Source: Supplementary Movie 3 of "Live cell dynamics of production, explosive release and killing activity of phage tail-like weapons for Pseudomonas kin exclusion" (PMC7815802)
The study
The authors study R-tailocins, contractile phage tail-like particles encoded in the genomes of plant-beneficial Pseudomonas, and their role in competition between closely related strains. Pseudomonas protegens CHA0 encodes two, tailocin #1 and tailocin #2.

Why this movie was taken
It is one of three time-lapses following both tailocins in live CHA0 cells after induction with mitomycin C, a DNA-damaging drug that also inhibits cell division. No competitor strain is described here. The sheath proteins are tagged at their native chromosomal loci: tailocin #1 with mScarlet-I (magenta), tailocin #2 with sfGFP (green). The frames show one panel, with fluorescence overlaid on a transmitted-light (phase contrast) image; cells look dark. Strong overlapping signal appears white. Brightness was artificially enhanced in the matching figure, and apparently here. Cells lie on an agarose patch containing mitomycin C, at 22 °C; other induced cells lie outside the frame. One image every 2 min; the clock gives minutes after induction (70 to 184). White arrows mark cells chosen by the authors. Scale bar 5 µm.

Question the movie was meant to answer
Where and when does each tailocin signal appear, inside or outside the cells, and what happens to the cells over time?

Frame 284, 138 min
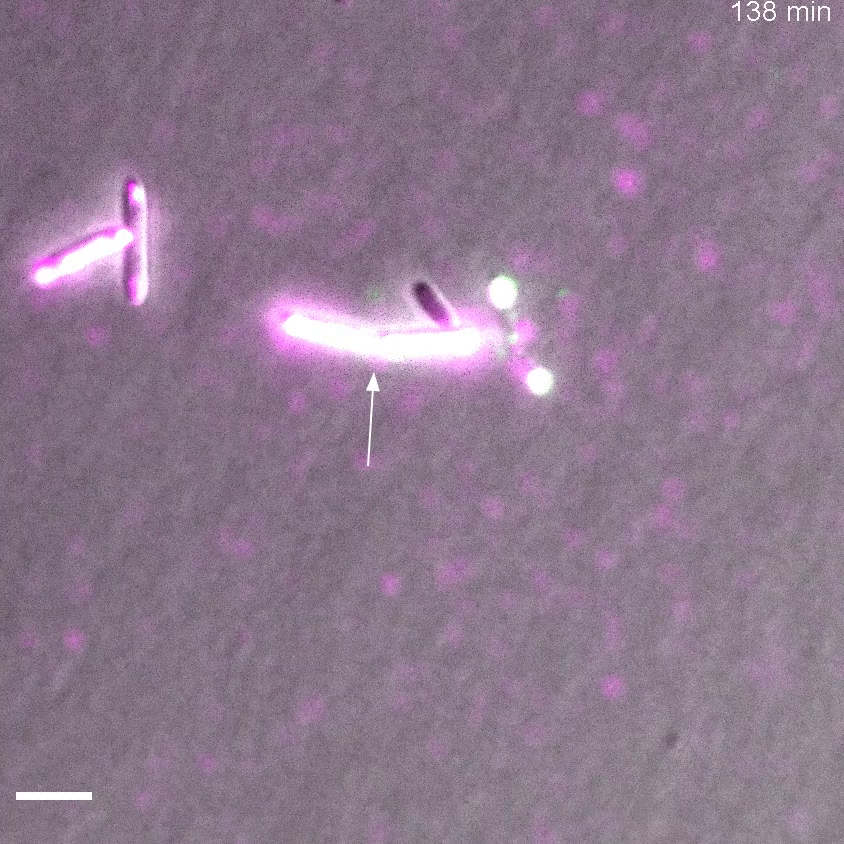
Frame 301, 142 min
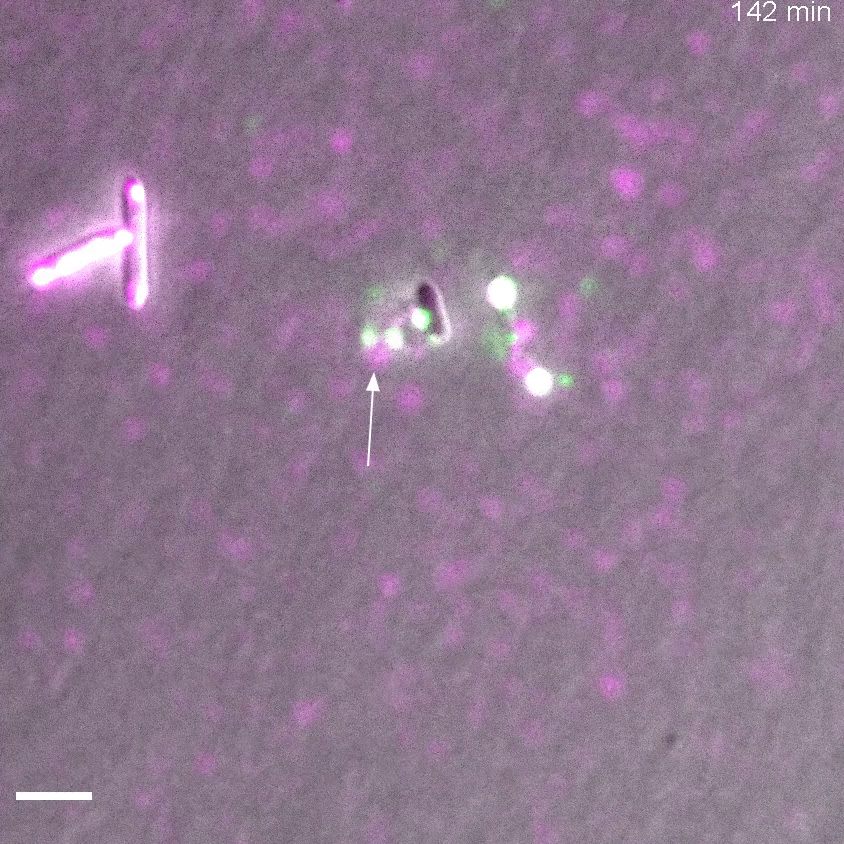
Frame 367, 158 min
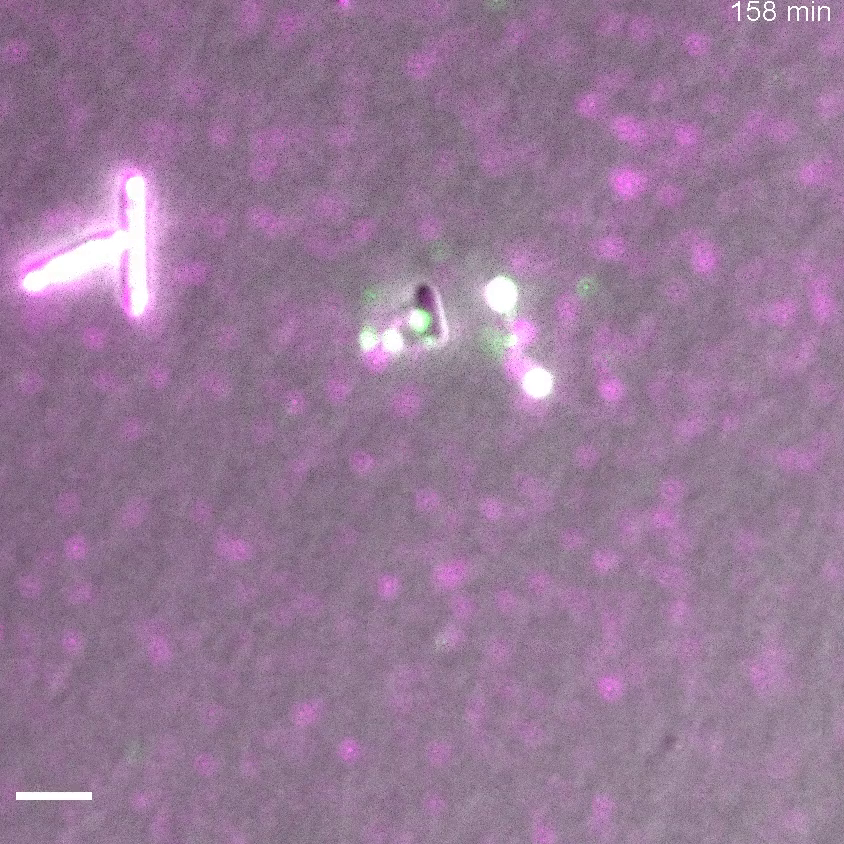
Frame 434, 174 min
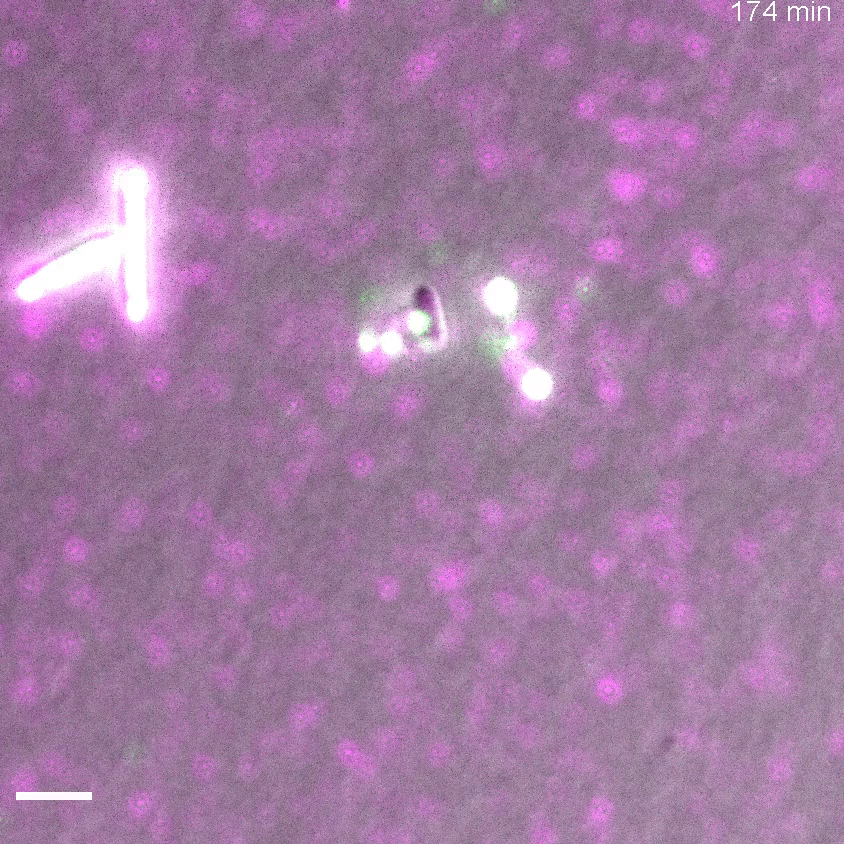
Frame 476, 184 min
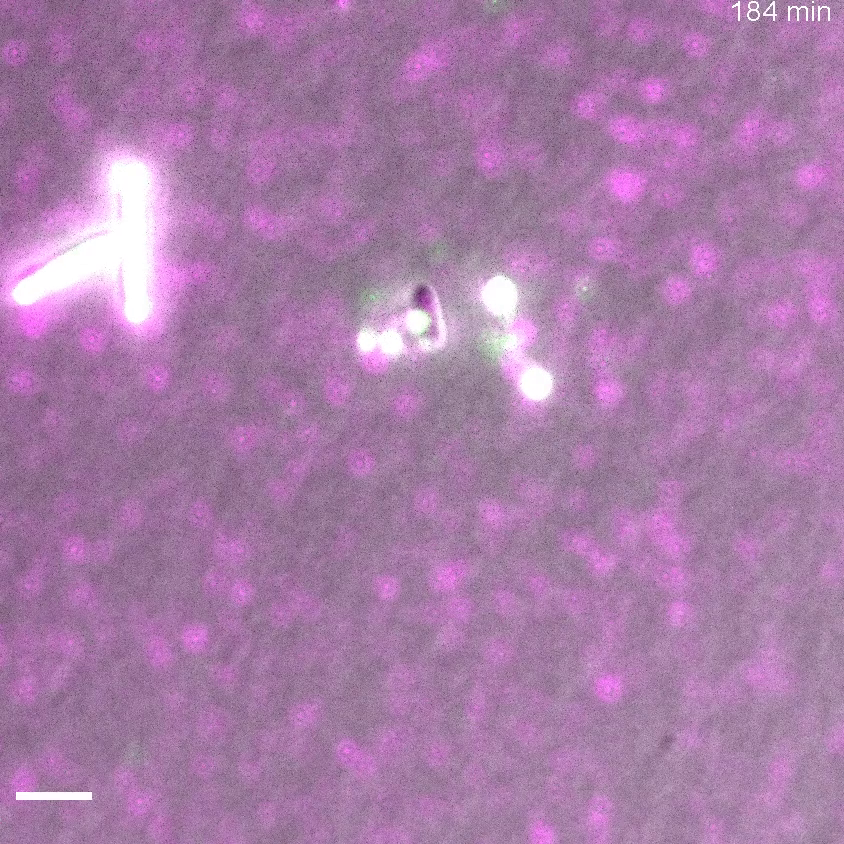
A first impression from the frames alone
After lysis, tailocin #1 disperses while much of tailocin #2 stays in compact remnants. Seen: when the pair bursts (138 to 140 min), a broad tailocin #1 cloud forms and thins into many scattered spots. The compact bodies left near the former septum and short rod are mainly tailocin #2 and persist for over 40 min. Isolated tailocin #2 spots are few. Inference: the two particles made by one cell may differ in solubility, aggregation or binding to envelope or DNA debris. They would then act over different ranges, with tailocin #1 a far-reaching weapon and tailocin #2 a local one. Lower tailocin #2 abundance, dimmer single sfGFP particles or tag-induced aggregation could give the same picture.

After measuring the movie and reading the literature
Both tailocins scatter; the contrast is largely display
When one pair of bacteria burst, green-tagged particles seemed to stay behind while magenta ones flew off, but the debris held both colours, some green also spread, and only one of five other lysis regions kept clearly more green.

When induced Pseudomonas protegens CHA0 cells burst, they release two contractile particles. The first reader saw tailocin #1 (magenta) fly off while tailocin #2 (green) stayed in compact remains, and suggested a far-reaching and a local weapon. The tests that would settle this, swapped tags in one cell and calibrated raw channels of this event, cannot be run on the published files.

The picture itself is there, in one event. Between 138 and 140 min the pair bursts, a magenta cloud spreads and thins, and green-white bodies remain. Movie 2 is the same pair in a milder display: magenta excess vanishes in one 2-min step, while green keeps 39% by 142 min.

Two parts of the reading weaken. First, the remains hold both colours in 3 of 3 events inspected: about 153 levels of red beside 170 of green in the brightest pixels here, partly saturated, white bodies after the first burst, and the single cell of Fig. 4a. Second, green rises around 2 of 2 bursts once pre-burst images are subtracted, up to 5.8 levels against at most 0.36 in the control for burst 2. It lies under a magenta channel exposed three to five times longer and stretched until its background shows.

Movies 4 and 5 show the channels separately. Fractions kept in the cell footprint (magenta/green) were 0.13/0.38, 0.45/0.46, 0.34/0.32, 0.38/0.40 and 0.72/0.17: one of five regions agrees, three are near equal, one is reversed. Scattered green spots in Movie 5 reach a median 3.2 um, magenta 3.4.

Some measurements go the other way. In Movie 5 21% of magenta but 8% of green lay beyond 2 um at 220 min, narrowing to 28% and 23% by 390 min. Weak magenta spots were more numerous, 121 against 79, the farthest lay at 9.6 um against 7.5, and the Movie 3 green cloud faded sooner with distance. Longer exposure and out-of-frame lysis may explain these, but that is untested.

Layout may add to the contrast: magenta stood at outer poles, green by the septum, where two bodies remained. Trapping by debris is inference.

The paper draws the asymmetry in the Fig. 4c cartoon, but its text says both tailocins became visible in the background, and the legend warns of enhanced brightness. No paper found compares two tailocins from one cell.

I put 65% on display, exposure, layout and burst variation. Retention by tailocin #2 or its tag in some bursts remains possible. Different ranges of action are not shown.

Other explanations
1. Real particle difference (tailocin #2 sticks to envelope or DNA debris, or is less soluble), about 17%. For: the Movie 2/3 pair, the Movie 5 left pair, larger far share of magenta early. Against: 3 of 5 regions near equal and 1 reversed; detected spots have similar median reach; two-coloured remnants. Needs swapped tags in the same cell: not available.
2. Tag effect (sfGFP sheath aggregates), about 10%. For: the mScarlet tag alters tailocin #1 structure and activity, so tags are not neutral; far green spots are brighter (median 31 against 17.5), as clusters would be, though display units differ. Against: nothing direct. A tailocin #1-sfGFP strain exists but only as induction counts.
3. Remnants are unlysed bodies or spheroplast fragments, about 8% as sole cause. For: round saturated bodies after burst 1. Against: the phase-dark cells vanish at 140 min.
Bleaching is unlikely: the loss is one 2-min step with a rise in the field. Bleed-through into the overlay remnants is not excluded; in Movie 5, 7 of 41 far green spots coincide with magenta (1.2 expected), so most spots are one-coloured.

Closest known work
PMC7815802 (source, opened), the nearest: same event, dispersal of both stated, green remnants drawn; no comparison of retention. PMC9213528 (opened, passages): same strain; O-polysaccharides are the tailocin #1 receptors on Pf-5, CHA0 resists its own particles, tailocin #2 extracts do not kill; no imaging of debris binding found. PMC10598620 (opened, passages): review by the same group, repeats projection over tens of micrometres; no contrast of particle types in them. PMC4834629 (abstract only): explosive lysis in P. aeruginosa biofilms through the pyocin endolysin, with membrane fragments and vesicles; explains the burst, not two particles. Five searches found no paper comparing debris retention of two tailocins from one cell. What is left as new is only an uncalibrated, inconsistent retention difference.

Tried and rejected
Green spot counts in Movie 3 as evidence of absence: rejected, since green spots were not above the noise floor and the channel was exposed less. Absolute magenta gain between Movies 2 and 3: not recoverable, offset and clipping differ. Box totals in Movie 4 (0.66/0.48, 0.81/0.25) mix neighbouring cells, so pre-lysis footprints were used; these are hand-boxed and not all cells were proved fully lysed, especially the Movie 4 left cell, the reversed case. Movie 1 overlay totals were not used as retention because magenta saturates before lysis. The later rise of green in Movie 4/5 debris was not interpreted. Post-lysis registration of Movies 2 and 3 is weak (r 0.26-0.38), so per-pixel red values are approximate. A check was a mistaken call to a tool that does not exist.

